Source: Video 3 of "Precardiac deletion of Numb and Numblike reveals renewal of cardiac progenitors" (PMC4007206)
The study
The authors study cardiac progenitor cells in early mouse embryos and ask how their number and fate are controlled, using lineage tracing, gene deletion, embryonic stem cells and cultured embryonic tissue. One tissue of interest is the second pharyngeal arch (PA2), a transient bulge near the developing heart.

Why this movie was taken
To test directly what PA2 cells can do outside the embryo. PA2s were dissected at about E9.0-9.5 and cultured flat (2D) in an uncoated dish, in serum-free medium with ascorbic acid at 37°C. No gene deletion is stated for this explant. In the lineage-traced embryos, Mesp1-Cre switches on the Ai9 reporter, so cells that expressed Mesp1 (early mesoderm) and all their descendants permanently carry red fluorescent protein (RFP). The movie is a single greyscale panel; the paper does not say whether the grey signal is RFP alone. The printed letters P and A are not explained for this movie. Culture day, frame interval and scale are not given for it.

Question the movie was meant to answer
What do the cells of the cultured PA2 explant do during the recording, and does behaviour differ between regions?

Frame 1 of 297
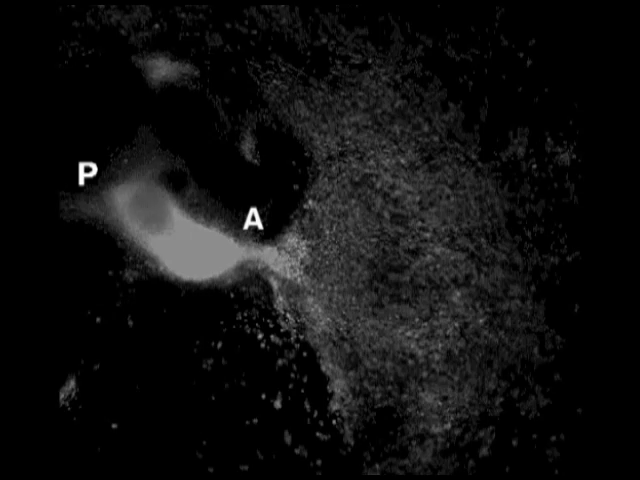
The second pharyngeal arch is a transient bulge of mesoderm and neural-crest mesenchyme wrapped in ectoderm and endoderm. In the embryo, its mesoderm includes second heart field progenitors, which are kept dividing and undifferentiated near the heart and then join the outflow tract as muscle; other arch mesoderm makes facial muscle. Cutting the arch out removes the tissue flow and neighbouring signals, so the culture tests what its cells do on their own: stay put, migrate, or differentiate, perhaps into contracting cardiomyocytes.

The explant has already attached and spread before recording began. A compact, thick mass remains near P, where stacked cells probably account for much of the strong signal. It narrows to a neck beside A, from which a broad, thin sheet of cells fans out over the dish, its edge breaking up into small groups and single cells. More isolated cells lie below the neck, some perhaps debris. Outgrowth is therefore strongly one-sided, suggesting that cells at the A end are more migratory or adhere better, though how the tissue landed could also cause this. If the signal is RFP, the sheet is largely Mesp1-descended mesoderm rather than neural crest. A single frame cannot show whether any cells are moving or contracting, or what they have become.

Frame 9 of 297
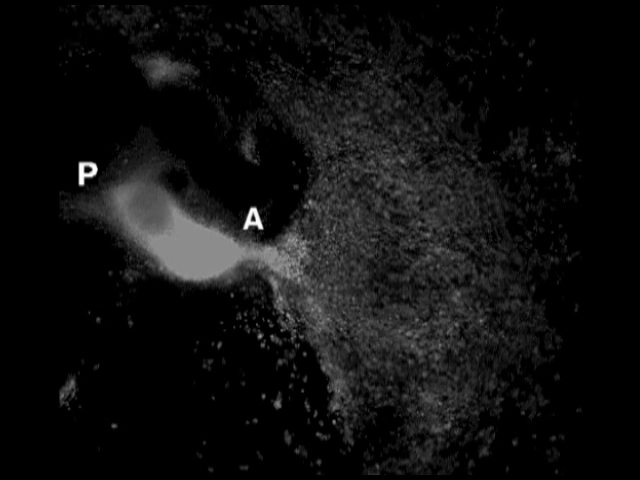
The explant is mechanically quiet over this stretch. The compact mass near P, the neck beside A and the outgrown sheet all keep their shape, and the scattered cells at the sheet's margin hold their positions. The faint changes in the sheet's texture are no larger than image noise and have no consistent direction, so they are not evidence of movement.

This leaves two readings open. Mesenchymal cells crawling on a dish typically take minutes to hours to move a cell length, so if these frames are only fractions of a second apart, migration would be invisible even if it is under way. If the frames are widely spaced, the sheet has stopped spreading for now. Contraction would look different: a coordinated tug, with neighbouring cells moving together and then returning. No such twitch appears, but this short window could fall between beats, so it does not rule out differentiated cardiomyocytes in either region.

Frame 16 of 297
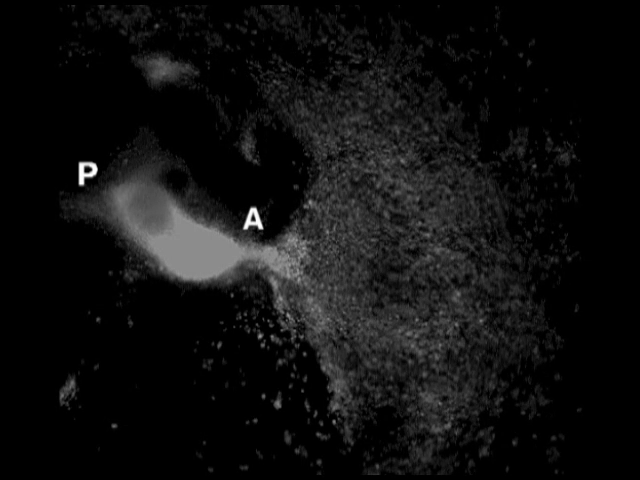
The explant is still quiet: no region contracts and no cell visibly changes place. The thick mass near P keeps its outline, the neck beside A neither shortens nor is pulled, and the sheet's cells and the loose cells around it stay where they were. The sheet's fine grain flickers slightly, but neighbouring patches do not shift together and then return, as they would if muscle cells were pulling on them.

The quiet stretch now covers the first 16 frames, which slightly weakens the idea of fast, continuous beating. It does not exclude slow or intermittent beating: in other cultures, young cardiomyocytes often pause for a second or more between beats, and at ordinary video rates 16 frames would last less than that. Whether the P and A ends behave differently therefore remains open; so far they differ only in how far their cells have spread.

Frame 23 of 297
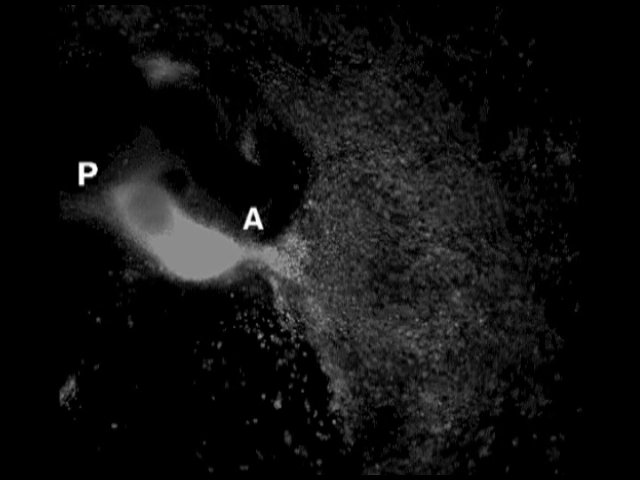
The outgrowth twitches once, and by frame 23 it has relaxed. In frame 17 the inner part of the sheet shortens toward a focus about a third of the way from the neck's opening to the sheet's far edge. Cells on the neck side, including the bright cobbled cluster, are drawn outward into the sheet, cells above and below converge on the same place, and cells just beyond it are drawn slightly back. Neighbours moving together toward one focus mark active shortening rather than crawling or drift. The pull is tiny, about 0.3% of the sheet's breadth at most; it appears within one frame, falls to about 60% in the next and is nearly gone two frames later, with a weak tail as the tissue recoils.

This fast, coordinated and reversible shortening is what a patch of coupled cardiomyocytes would produce, though no muscle marker identifies the cells. The neck behaves as a passive tether: it stretches, and the pull fades along it toward the mass. The nearest loose cells below it are tugged slightly while more distant ones stay put. The outer sheet does not move, so the regions differ: the beat arises in the inner outgrowth at the A end, and P shows no contraction of its own.

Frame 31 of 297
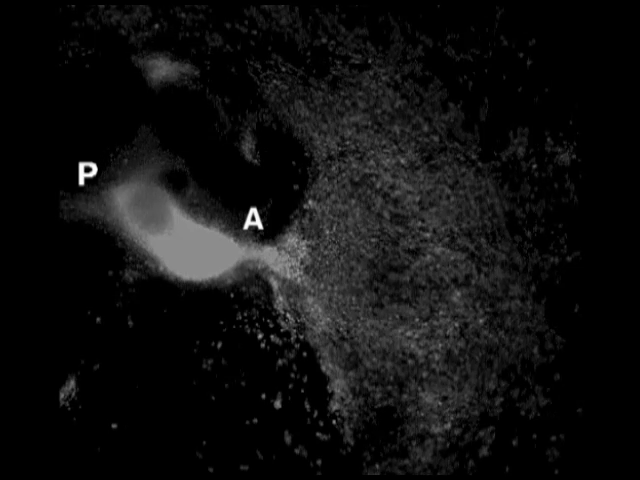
The explant rests again after its twitch: from frame 24 to 31 the last trace of recoil fades, and the inner sheet, the neck and the cobbled cluster return to the positions they held before the pull. Complete recoil means the shortening left no lasting deformation, as expected when muscle cells relax against elastic neighbours and attachments to the dish. It also argues against cells letting go and creeping toward the focus, which would leave them displaced.

The outer sheet took no measurable part in the twitch and stays still now. Its small bright clump, the curved band of cells above it and the streaked, apparently aligned cells near the far edge keep their positions, and the signal along that edge is steady, so cells are neither detaching nor losing reporter. These cells may not be contractile, may not be coupled to the beating patch, or may be too firmly spread on the dish to be moved by it. One twitch does not show a rhythm; whether another follows will tell whether the patch has its own pacemaker activity.

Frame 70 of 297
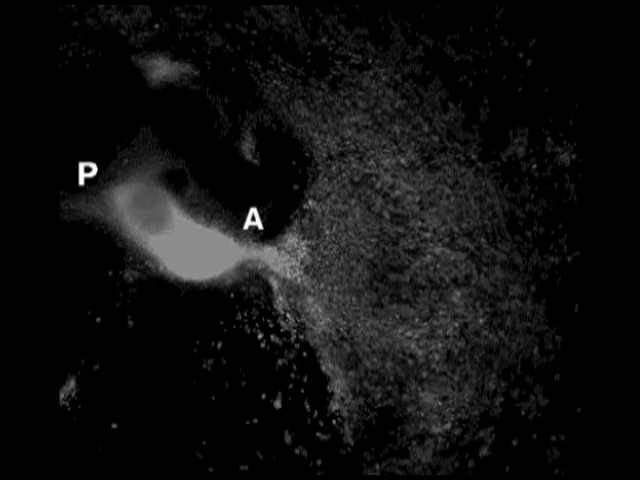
The inner sheet twitches a second time, in frames 47 and 48, and is at rest again by frame 70. The pull has the same focus, strength and time course as the first: cells on the neck side are drawn outward, the neck stretches, and everything recoils to its starting position. Taken at face value, a group of cardiomyocytes is firing repeatedly without an outside stimulus.

The repeat is suspiciously exact, however. It comes 30 frames after the first, and the fine flicker of cells that do not move, in the outer sheet and in the mass near P, also returns in the same pattern after 30 frames. Living tissue can repeat a beat closely, but unrelated flicker should not recur, so this is probably the same short recording replayed. The second twitch may therefore be a copy and cannot yet establish a rhythm.

The thick mass, the neck and the outer sheet keep their architecture, with no spreading, retraction or detachment. If the recording is replayed, this steadiness covers less real time than the frame count suggests and says little about slow migration. If the signal is RFP, it still marks Mesp1 ancestry whether or not a cell has become muscle.

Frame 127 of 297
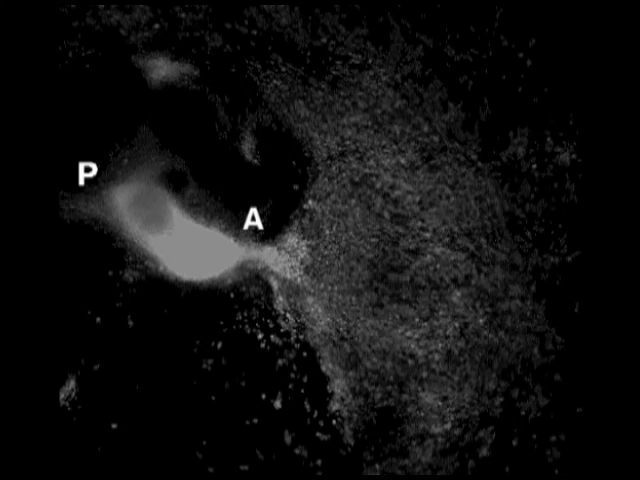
The inner sheet twitches twice more, at frames 77 and 107, and rests again by frame 127. Each pull gathers the neck-side cells and those above and below toward the same focus in the inner sheet, then releases them completely; the cobbled cells at the neck's opening and the cells along the sheet's concave border are among those displaced. The spacing is again 30 frames and the flicker of the still cells repeats with it, so these twitches are best read as replays of one beat, not as independent beats.

The beat can still be placed. Shortening is concentrated within the inner sheet, where tissue is compressed by about 1% along the line from the neck; the neck is stretched rather than shortened. The side of the mass facing A follows passively, drawn toward the sheet by about a third of the movement at the neck's opening, and the pull weakens farther toward P. The textured margins of the mass would reveal a twitch as strong as the sheet's, and none starts there. Its dense core is too uniformly bright to show internal movement, so a weak or hidden contraction near P remains possible. The visible regional difference is that the spread outgrowth contracts and the compact mass is pulled.

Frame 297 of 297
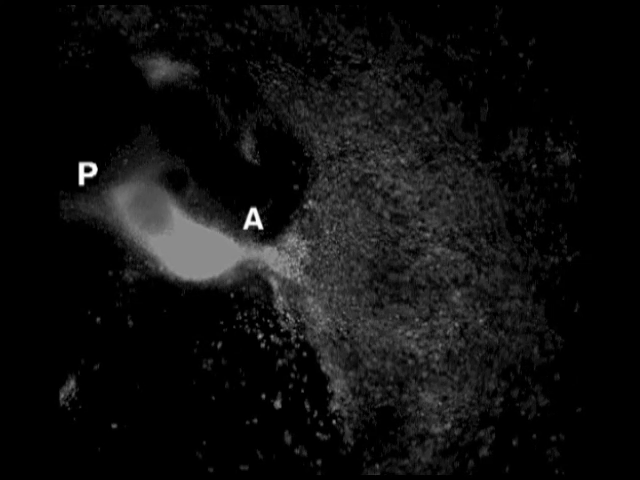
The outgrowth twitches six more times before the end, at frames 137, 167, 197, 227, 257 and 287, and finishes at rest. Every pull has the same focus in the inner sheet and the same strength, rapid onset and full release. The recording now proves to be a loop: frames 126 to 137, which include the onset of a twitch, return identically as frames 276 to 287, which independent images of living tissue would not do. With the flicker of still cells recurring every 30 frames, the movie is best understood as one clip of about 30 frames played nearly ten times.

It therefore documents one contraction and recoil, not ten beats. The 30-frame spacing is the length of the clip and gives no beating rate or regularity. The unchanged outline, the steady outer edge and the loose cells holding their places likewise cover only that short clip, so they do not show that migration has stopped. The spread of cells from the A end shows that outgrowth came before filming.

The regions do differ in the beat that was recorded. The inner outgrowth at the A end shortens, the neck and nearby mass are pulled along, and the outer sheet stays still. The cells are probably cardiomyocytes derived from arch mesoderm, but muscle markers would be needed to confirm it.

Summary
The cultured PA2 explant consists of a compact mass near P joined by a neck beside A to a broad, attached cell sheet. In the embryo, second heart field progenitors in arch mesoderm leave the arch and become outflow-tract muscle. Here, the outgrowth formed before filming, and part of it contracts.

In frame 17 the inner sheet shortens toward a focus about a third of the way from the neck's opening to the far edge. Cells on the neck side are drawn outward, cells above and below converge, and cells just beyond are drawn slightly back. The pull is at most about 0.3% of the sheet's breadth, peaks within one frame, and is almost released two frames later. The neck stretches and the near part of the mass follows weakly; the outer sheet and distant loose cells stay still. This is best explained by a small group of coupled cardiomyocytes beating.

The twitch recurs every 30 frames to frame 287, ten times in all. However, frames 126 to 137 return identically as frames 276 to 287, and the flicker of motionless cells also repeats every 30 frames. The movie is therefore almost certainly one clip of about 30 frames, looped. It shows one beat; neither rate nor regularity can be read from it.

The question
The cells do contract, and behaviour differs between regions. The inner outgrowth at the A end shortens and recoils, while the neck and the mass toward P move only as if pulled, less and less with distance from the sheet. At its textured margins the mass would show a twitch as strong as the sheet's, and none starts there; its uniformly bright core could hide a weak one. The outer sheet is still, so spreading and beating are not the same property.

Migration during filming is not tested, because the loop covers too little independent time. Cardiomyocyte identity is an inference from the speed, coordination and full reversal of the pull. Facial muscle, the arch's other muscle fate, is less likely if the culture was short: in embryos, second-arch muscle precursors lack detectable muscle myosin transcripts at E10.5 and first show them at about E11.5 or later (PMC9224566). The culture day is not given, so this is not decisive. RFP, if that is the signal, would show Mesp1 ancestry, not muscle identity.

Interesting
1. The contraction is confined to the inner sheet. Those cells may have left the arch earliest and differentiated, or only they may be coupled densely enough to pull together; the outer cells may be another fate, or muscle still too immature to beat. The localization is well supported, its cause is a guess. Calcium imaging of an unlooped recording, followed by staining of the same explant for cardiac troponin T and Isl1, would separate these.

2. The neck and the nearest loose cells are tugged, whereas loose cells farther off are not. The beating patch is thus mechanically linked to neighbours that need not be muscle themselves, through junctions or shared matrix. Confidence in passive movement is moderate. Calcium imaging would show whether the tugged cells fire, and cutting the neck would test whether the mass follows only by tension.

3. Outgrowth and beating both occur at the A end. Cells there may be released from signals inside the arch that hold back differentiation, or may have been more advanced when dissected; placement on the dish could also decide which end spreads. Confidence is low from one explant. Reversing the orientation of several explants and filming from plating would test this.

4. A rounded, dimmer patch persists in the mass near P. It could be a lumen, perhaps an arch artery or pharyngeal pouch, or a group of unlabelled cells. Confidence is low. Confocal sections with endothelial, endodermal and neural-crest markers would identify it.

